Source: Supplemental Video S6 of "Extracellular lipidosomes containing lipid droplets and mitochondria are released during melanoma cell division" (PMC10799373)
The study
The authors use electron microscopy, confocal microscopy and live imaging to study FEMX-I cells, a human melanoma line derived from a lymph node metastasis. They look at the ends of the cells' long processes ("cell extremities"), at the organelles in them, and at the membrane protein CD133.

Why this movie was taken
It is one of a set of live recordings following individual cells and their lipid droplets over hours. No drug treatment or gene silencing is mentioned for this movie. Cells grow on fibronectin-coated glass-bottom dishes and were incubated for 2 h before imaging with LipidSpot 610, a dye for neutral lipid that accumulates in lipid droplets (red). The grey image is phase contrast. Single panel, widefield microscope, 20x objective, 37 °C. The clock at top right is in minutes, from 0' to 480'; 97 frames, so about 5 min apart if evenly spaced. Scale bar 10 µm.

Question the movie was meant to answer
How do the cells, their extremities and the red-stained lipid droplets behave over time?

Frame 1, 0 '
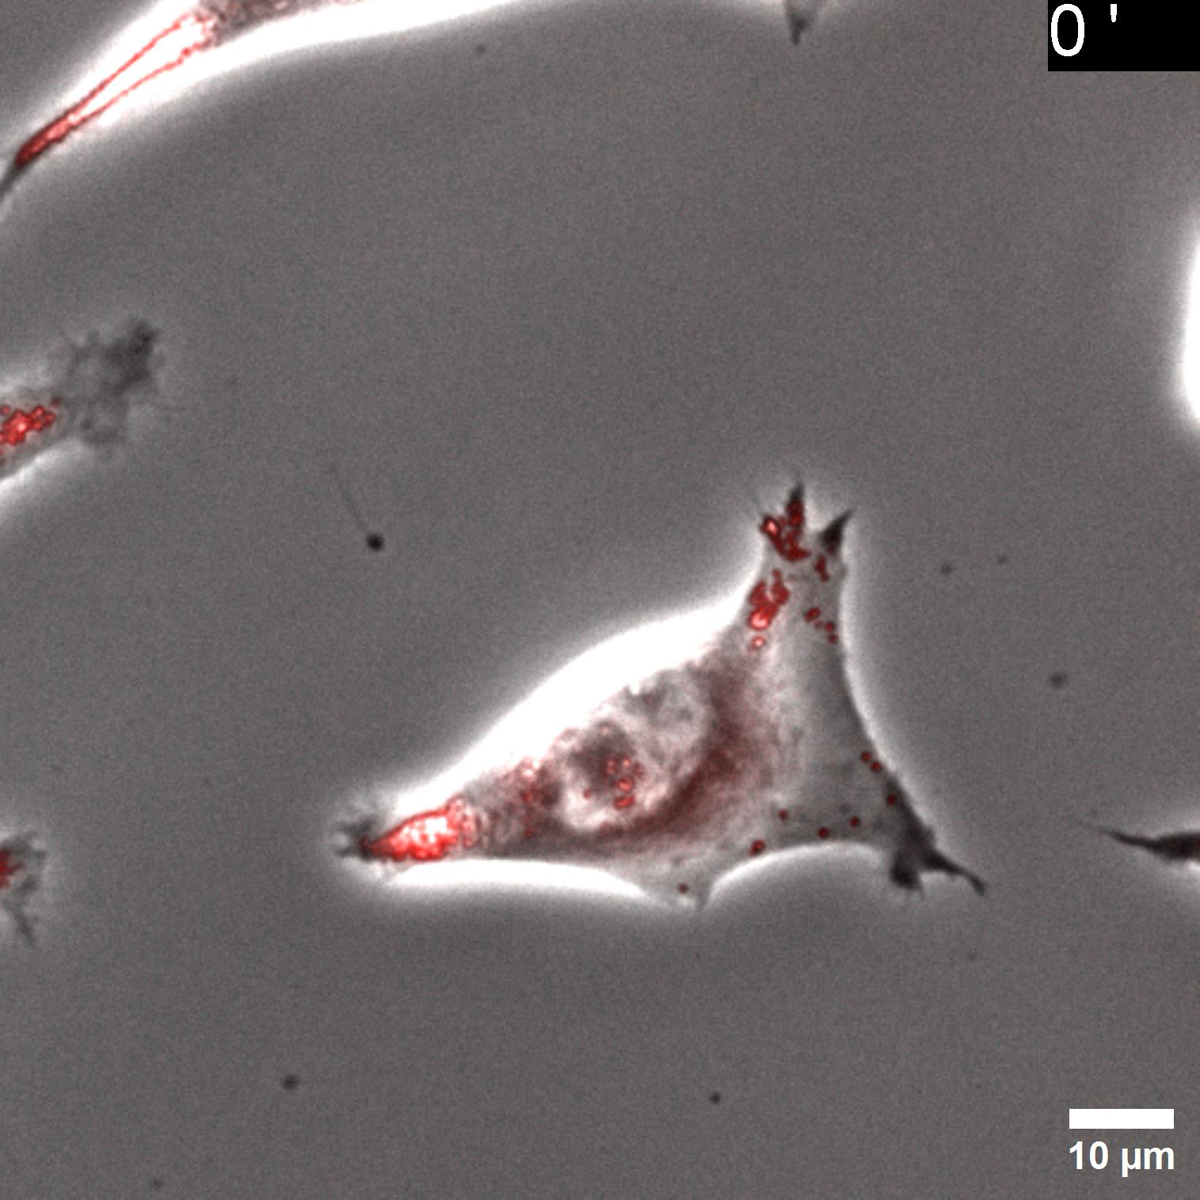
FEMX-I melanoma cells grip fibronectin through integrin adhesions, and actin-driven protrusion and myosin contraction move their extremities. Their lipid droplets store triglycerides and sterol esters under a phospholipid monolayer. In other cells, droplets form at the ER, travel on microtubules and supply fatty acids for membranes or mitochondria. The recording asks whether droplets stay with particular extremities as the cells move and reshape.

The central cell is spread, about 60 µm long, and probably under tension, since its edges curve inward between anchored corners. LipidSpot shows that its droplets are distributed unequally: they pack densely behind the spiky tip nearest the nucleus, form clusters in the upper extremity, and lie singly along the edge toward the third corner. A few overlie the nuclear region, where widefield imaging cannot give their depth. The weaker diffuse signal beside the nucleus may be dye in ER membranes or out-of-focus light.

A neighbour extends a thin, ruffled, fan-like extremity, with droplets massed just behind it, so its thinnest part is nearly droplet-free. Between the cells, a dark body about 1–2 µm wide trails a fine thread and lacks visible LipidSpot signal; it could be a remnant left by a retracting cell, but its origin is unseen. One frame cannot show which end leads.

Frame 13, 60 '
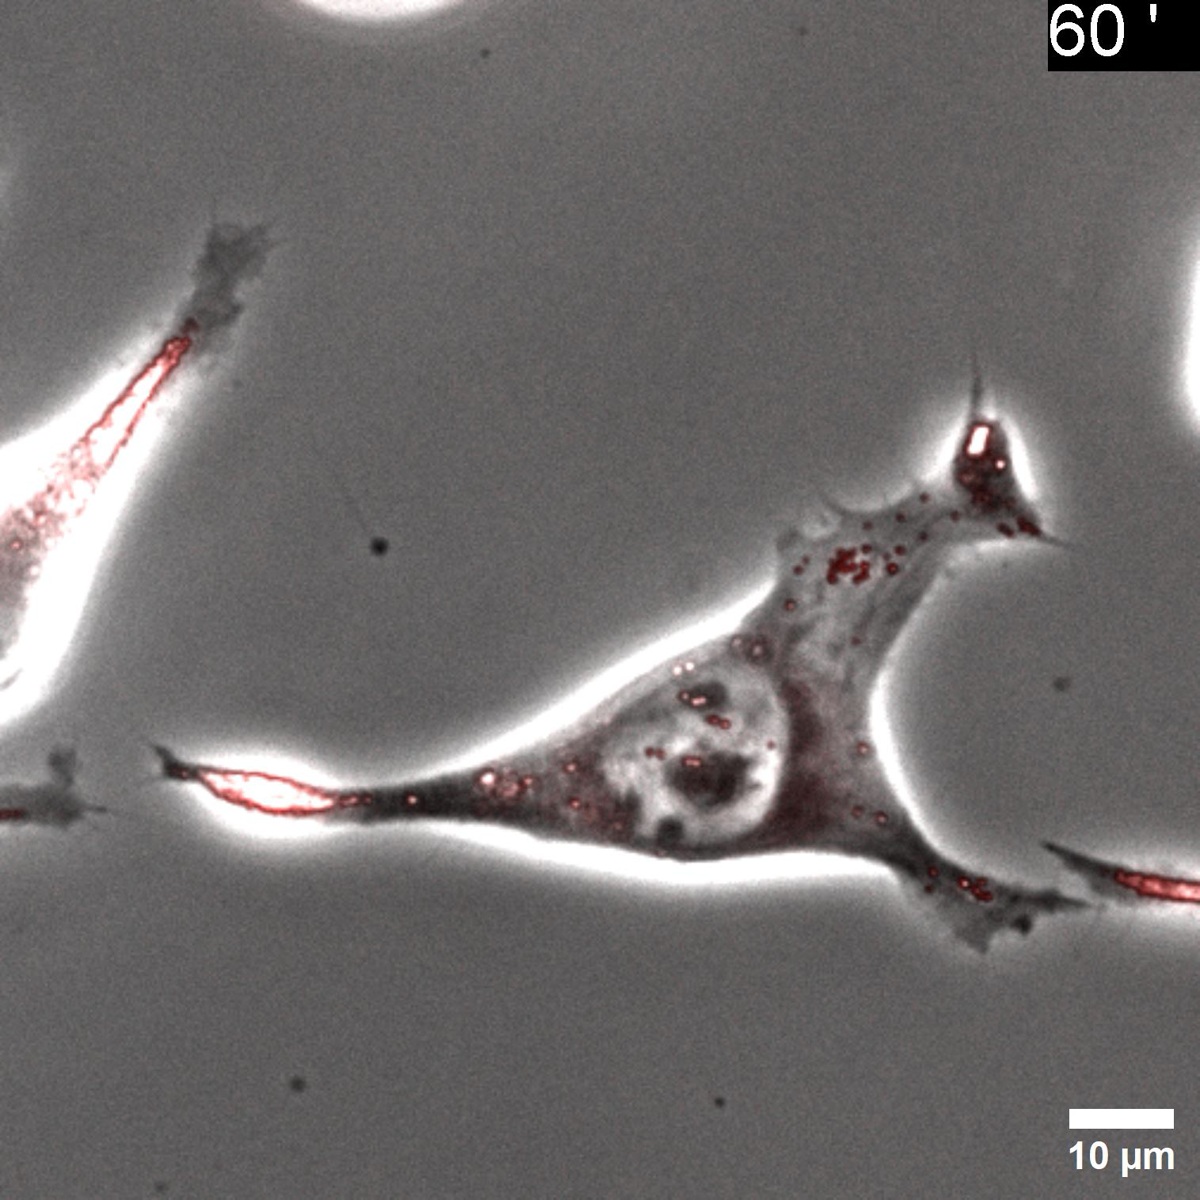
The central cell is stretching in several directions at once: its left-pointing extremity grows one way while its nucleus shifts about 6 µm the other way. That extremity gained about 13 µm between 10' and 20', then pulled back 4–5 µm and thickened into a phase-bright swelling joined to the body by a thin neck; by 60' a fine point reaches forward again ahead of the swelling. Its dense droplet pool loosened into a file along the neck, which then largely emptied, so many droplets probably entered the swelling, by microtubule motors or cytoplasmic flow. Saturated phase light masks its interior, so the LipidSpot outline there need not be a lipid shell.

The upper extremity forked around 40', and droplets entered both branches. The outer branch balled up and shortened by 55', while the inner one became a phase-bright terminal swelling, so by 60' a single droplet-filled end remains. One cluster stayed behind in the stalk. The lower corner advanced close to a neighbour's tip as the small anchor on the lower edge disappeared, probably released by tension.

The fan-tipped neighbour advanced about 13 µm, its droplets still behind the thin fan. No single leading end has emerged in the central cell.

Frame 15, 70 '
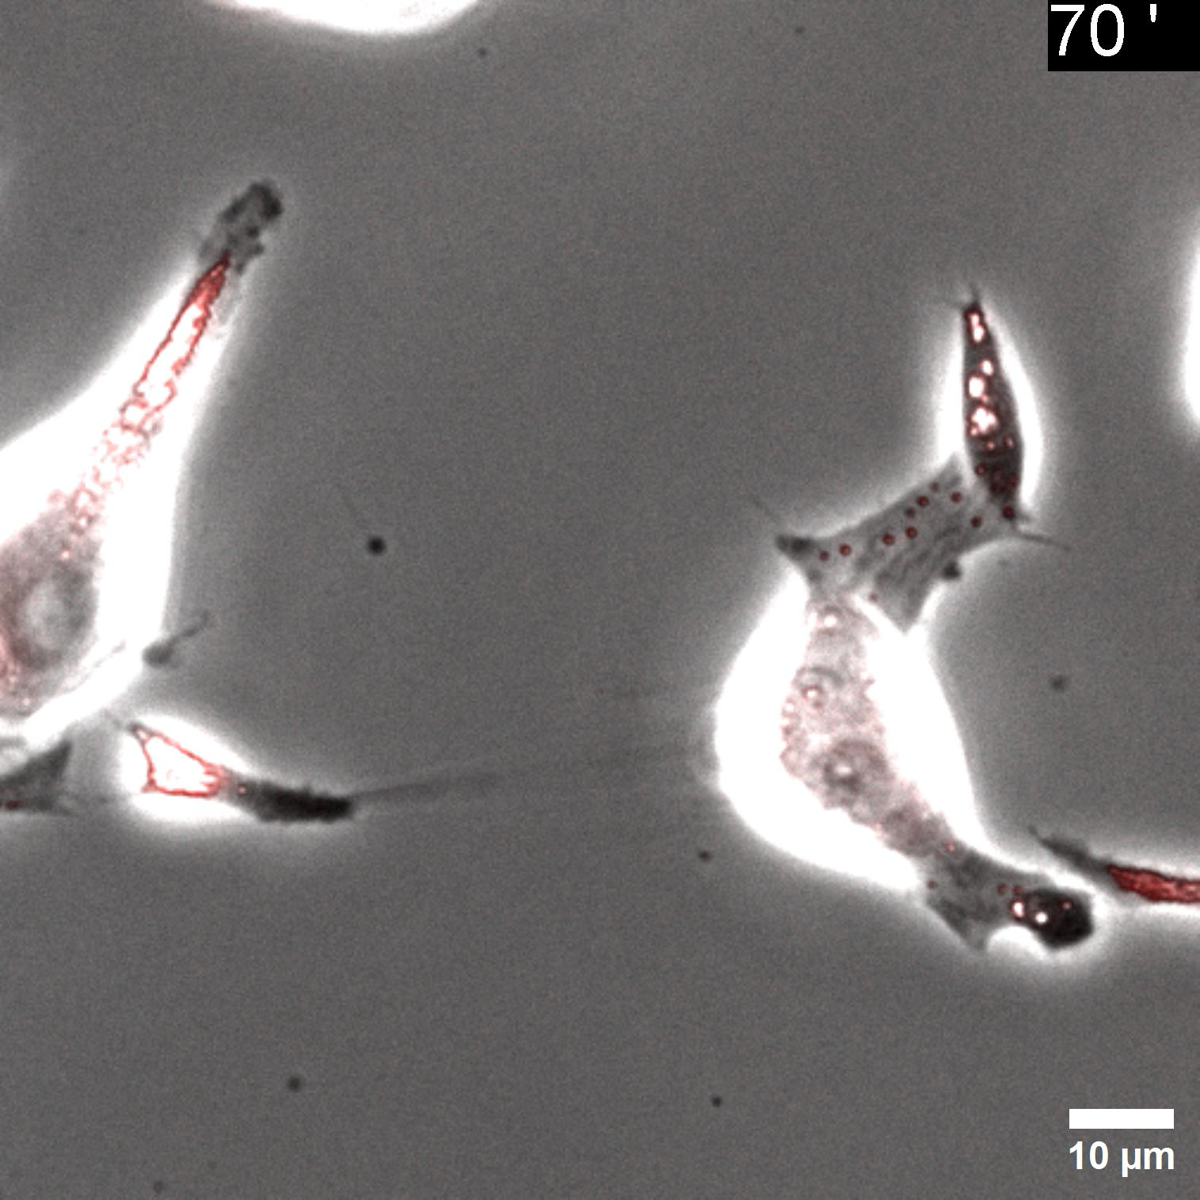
The central cell has torn away from its left extremity, which makes that side its rear for the moment. The neck was still continuous but thinner at 65'. By 70' the body had recoiled, its nuclear region moving 10–12 µm away from that end within 5 minutes and leaving a gap of some 35 µm crossed only by faint threads. Opposing pull on the neck probably exceeded its strength, and myosin contraction and elastic recoil did the rest. The threads are probably retraction fibres or membrane tethers, so complete severing is not proven. The stranded piece keeps its swelling and a stub of neck with LipidSpot signal, so the cell has probably left droplets behind.

The released body thickened and brightened, as a cell does when it rounds up. Its upper branch meanwhile lengthened about 10 µm. The stalk cluster moved toward that branch and broke into single droplets as the branch filled, which suggests outward transport or flow. The lower corner formed a rounded swelling holding a few droplets.

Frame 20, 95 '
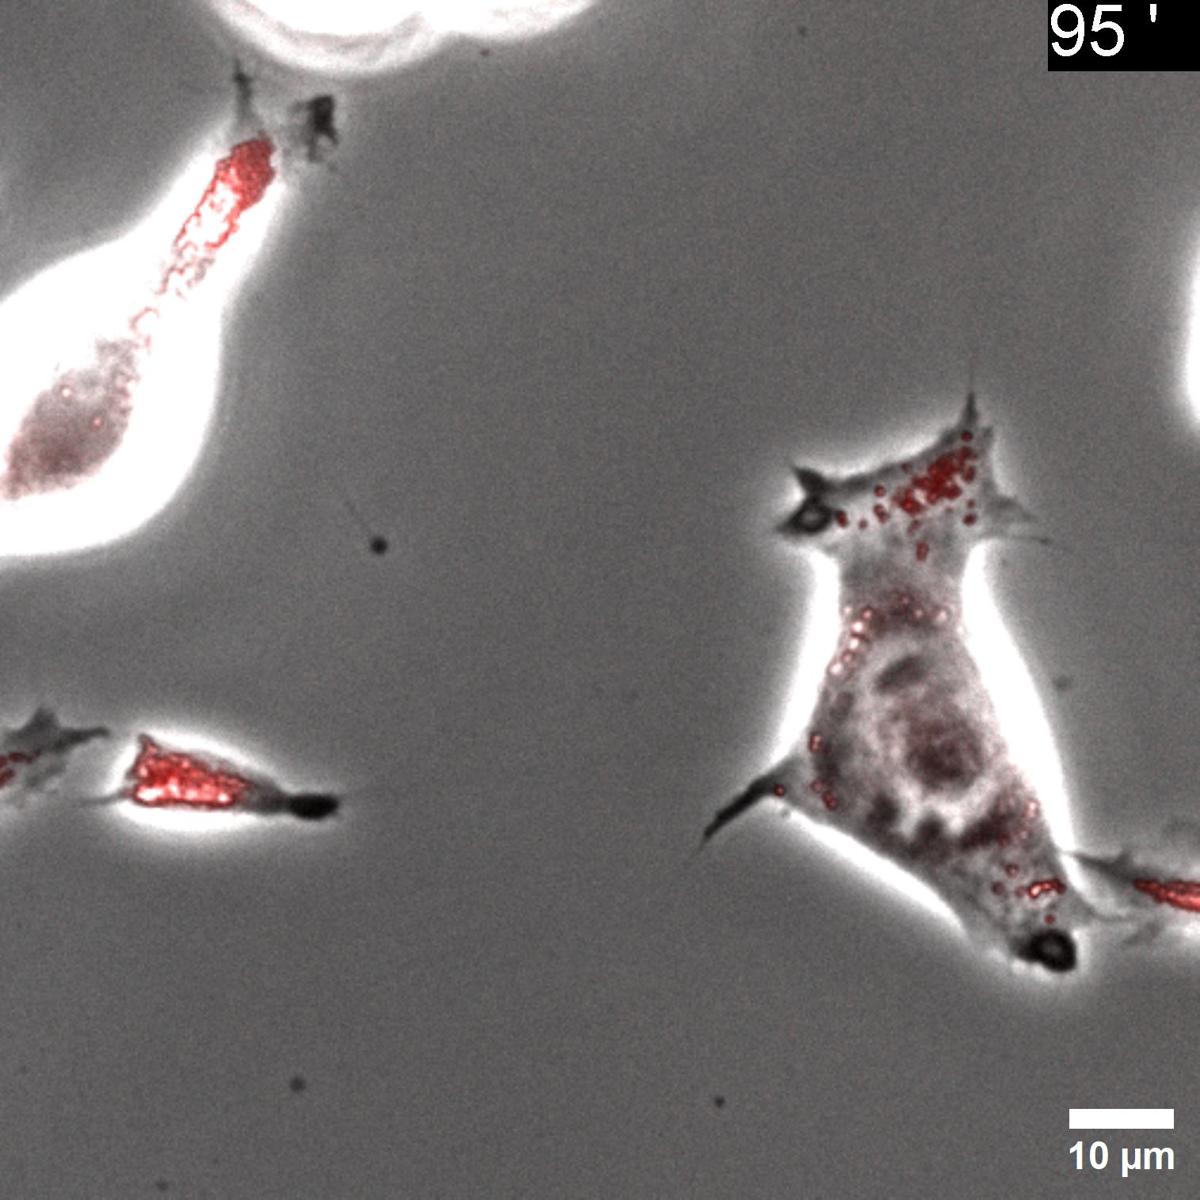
The central cell is re-spreading after the tear, its thickened body flattening within 5–10 minutes until the nuclear region is clear, as expected once recoil ends and adhesions carry load again. The upper branch has withdrawn about 10 µm, mostly after 80'. Its droplets were already gathering at its base by 80', before most of the shortening, and now form a cluster there; contraction probably drove cytoplasm back, though motor transport is possible. So outward droplet movement is reversible.

The torn side sends out a new thin process, with droplets near its base, so losing an extremity has not fixed that side as the rear.

The stranded piece persists without following the cell. A strand still leaves its neck at 90'; by 95' the connection is too faint to follow across the gap, which does not show that it has parted. As the piece dims, LipidSpot resolves packed droplets inside, confirming cargo left behind.

The fan-tipped neighbour released its rear by 90', its nuclear region moving about 18 µm toward the tip while droplets stayed packed near the front.

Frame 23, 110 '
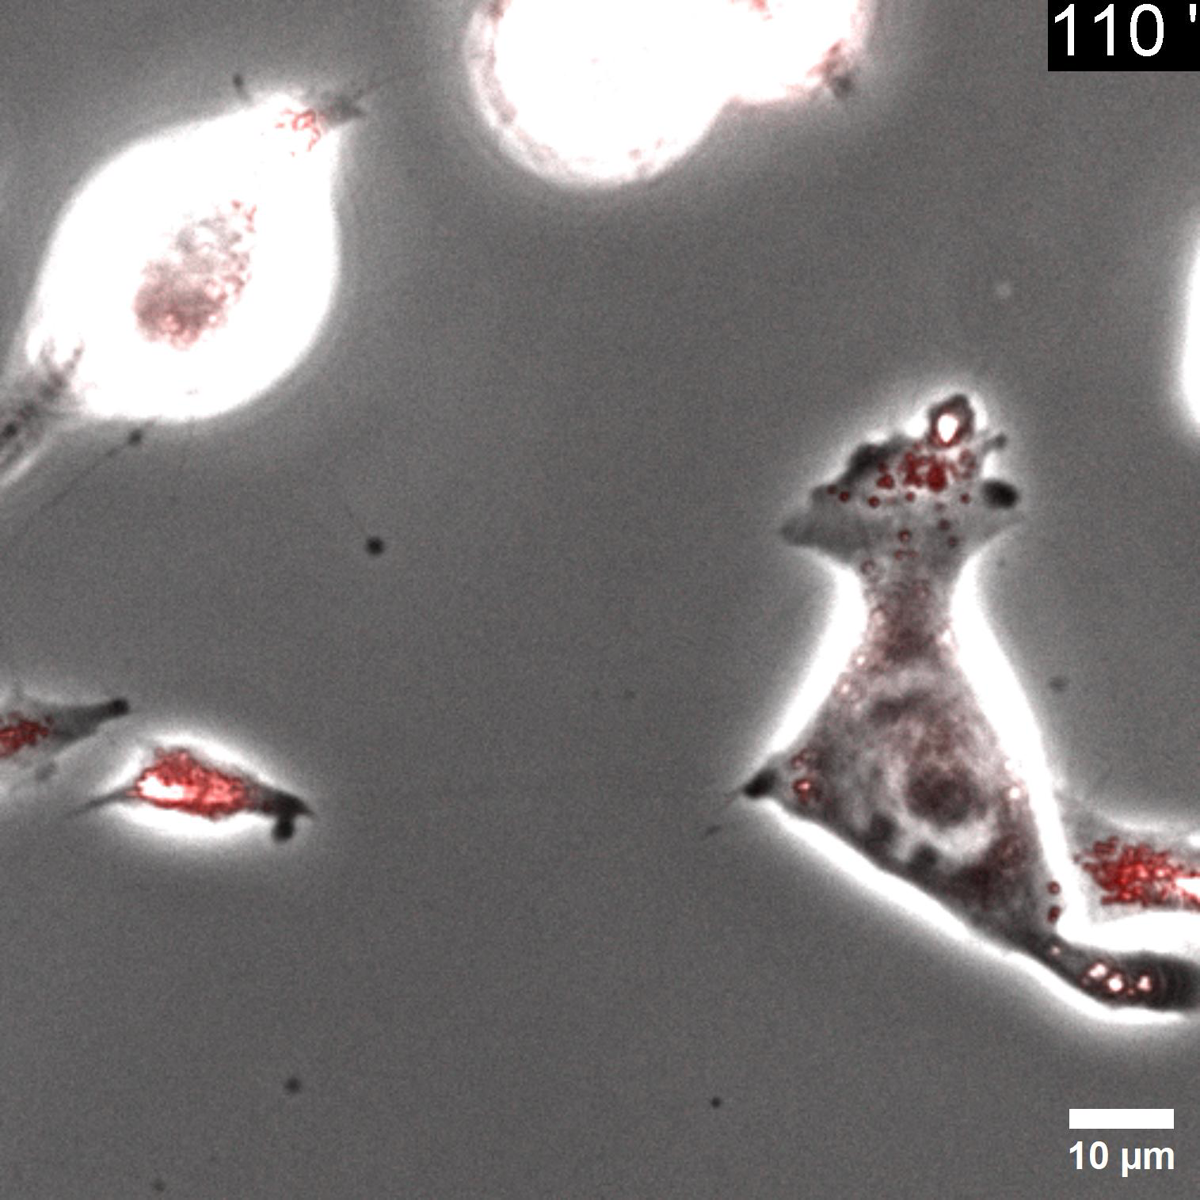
The central cell is now extending mainly from its lower corner, beneath a neighbour that has moved in alongside. The corner's swelling gave way to a slender protrusion by 105', about 9 µm beyond it, which then thickened and left the field by 110'. Droplets waited at the base until 105', then entered within 5 minutes, at roughly 2 µm/min. So protrusion came first; microtubule motors or cytoplasm pushed in by contraction could have carried them. The nucleus shifted about 4 µm the same way. The torn-side process shortened to a stub, so it was a brief probe. The upper extremity keeps its droplets but swells at its tip.

The fan-tipped neighbour's rounded body moved about 17 µm toward its slower-moving tip, shortening the front process. Fewer droplets show there and more surround the nuclear region, though phase glare hides any between. A beaded thread now trails from this cell, making a similar cell-remnant origin more plausible for the isolated dark body.

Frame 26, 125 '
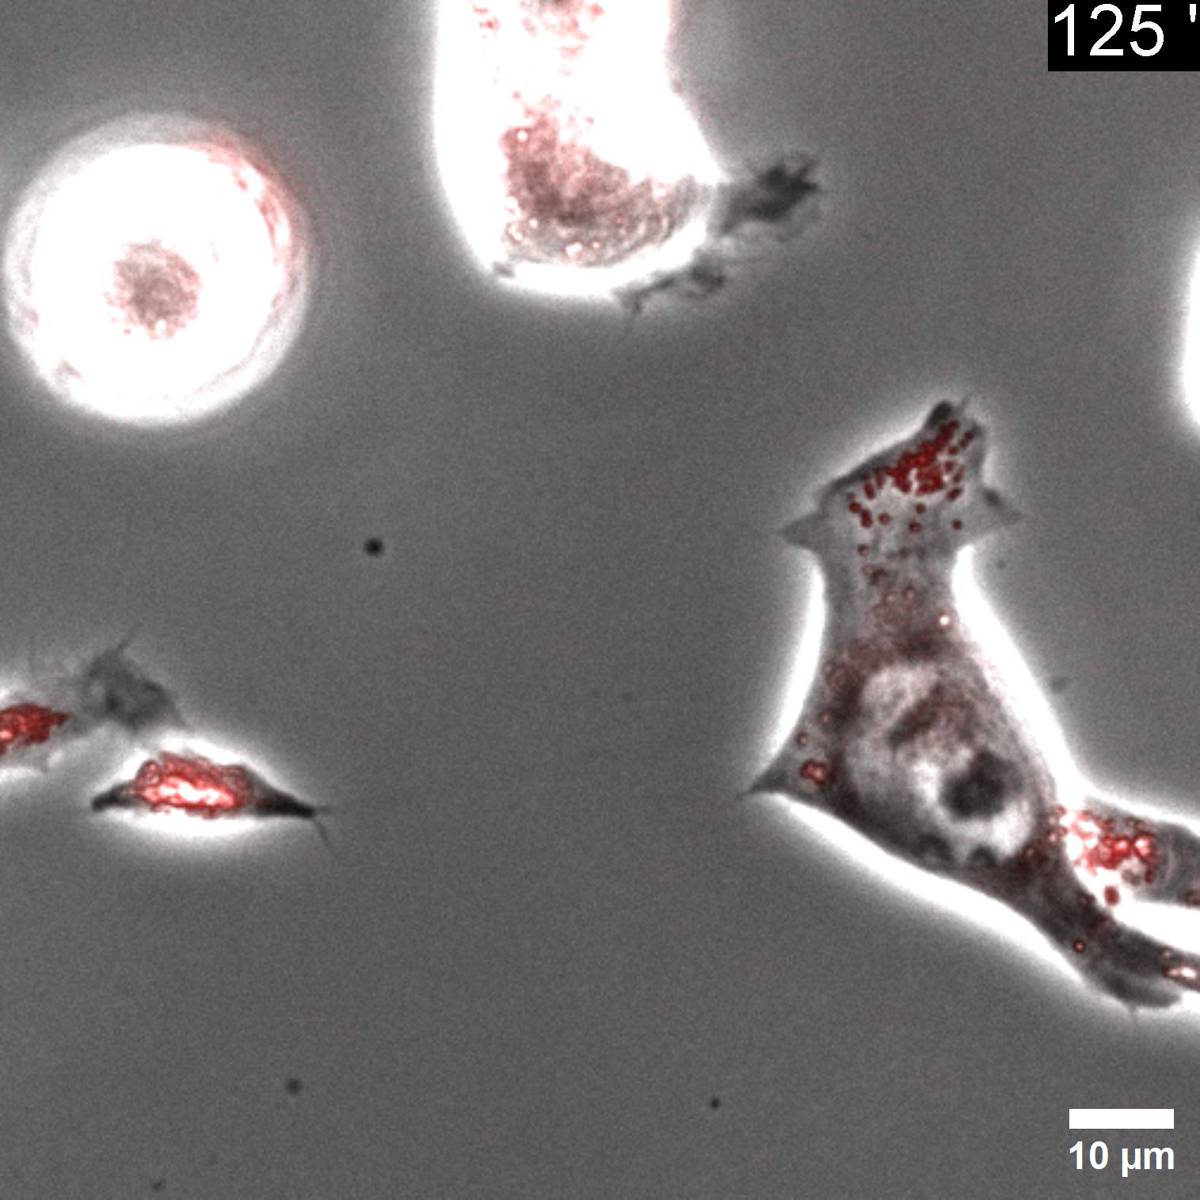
The fan-tipped neighbour has lost its front-rear shape, withdrawing its front extremity between 115' and 120' and becoming nearly spherical; its rear process has gone from view by 125'. LipidSpot now marks a crescent at the rim on the former front side, so the tip's droplets were probably pulled in with it. Loss of adhesion plus cortical myosin contraction would explain this. Mitotic rounding is possible, but phase glare hides any chromosomes.

The rounded cell above does the opposite: short, droplet-poor protrusions appear at 115' and change by 120', then a ruffled one about 10 µm long dominates as its body elongates downward.

The stranded piece stays active, resorbing one knob, thickening its opposite end and projecting a fine process. It probably retains working actin, as enucleated fragments do elsewhere.

The central cell's upper tip swelling flattens by 115', so it was transient; its droplets remain clustered near that edge. Its nucleus shifts about 3 µm further toward the lower extremity, whose droplets thin out in view, probably moving onward.

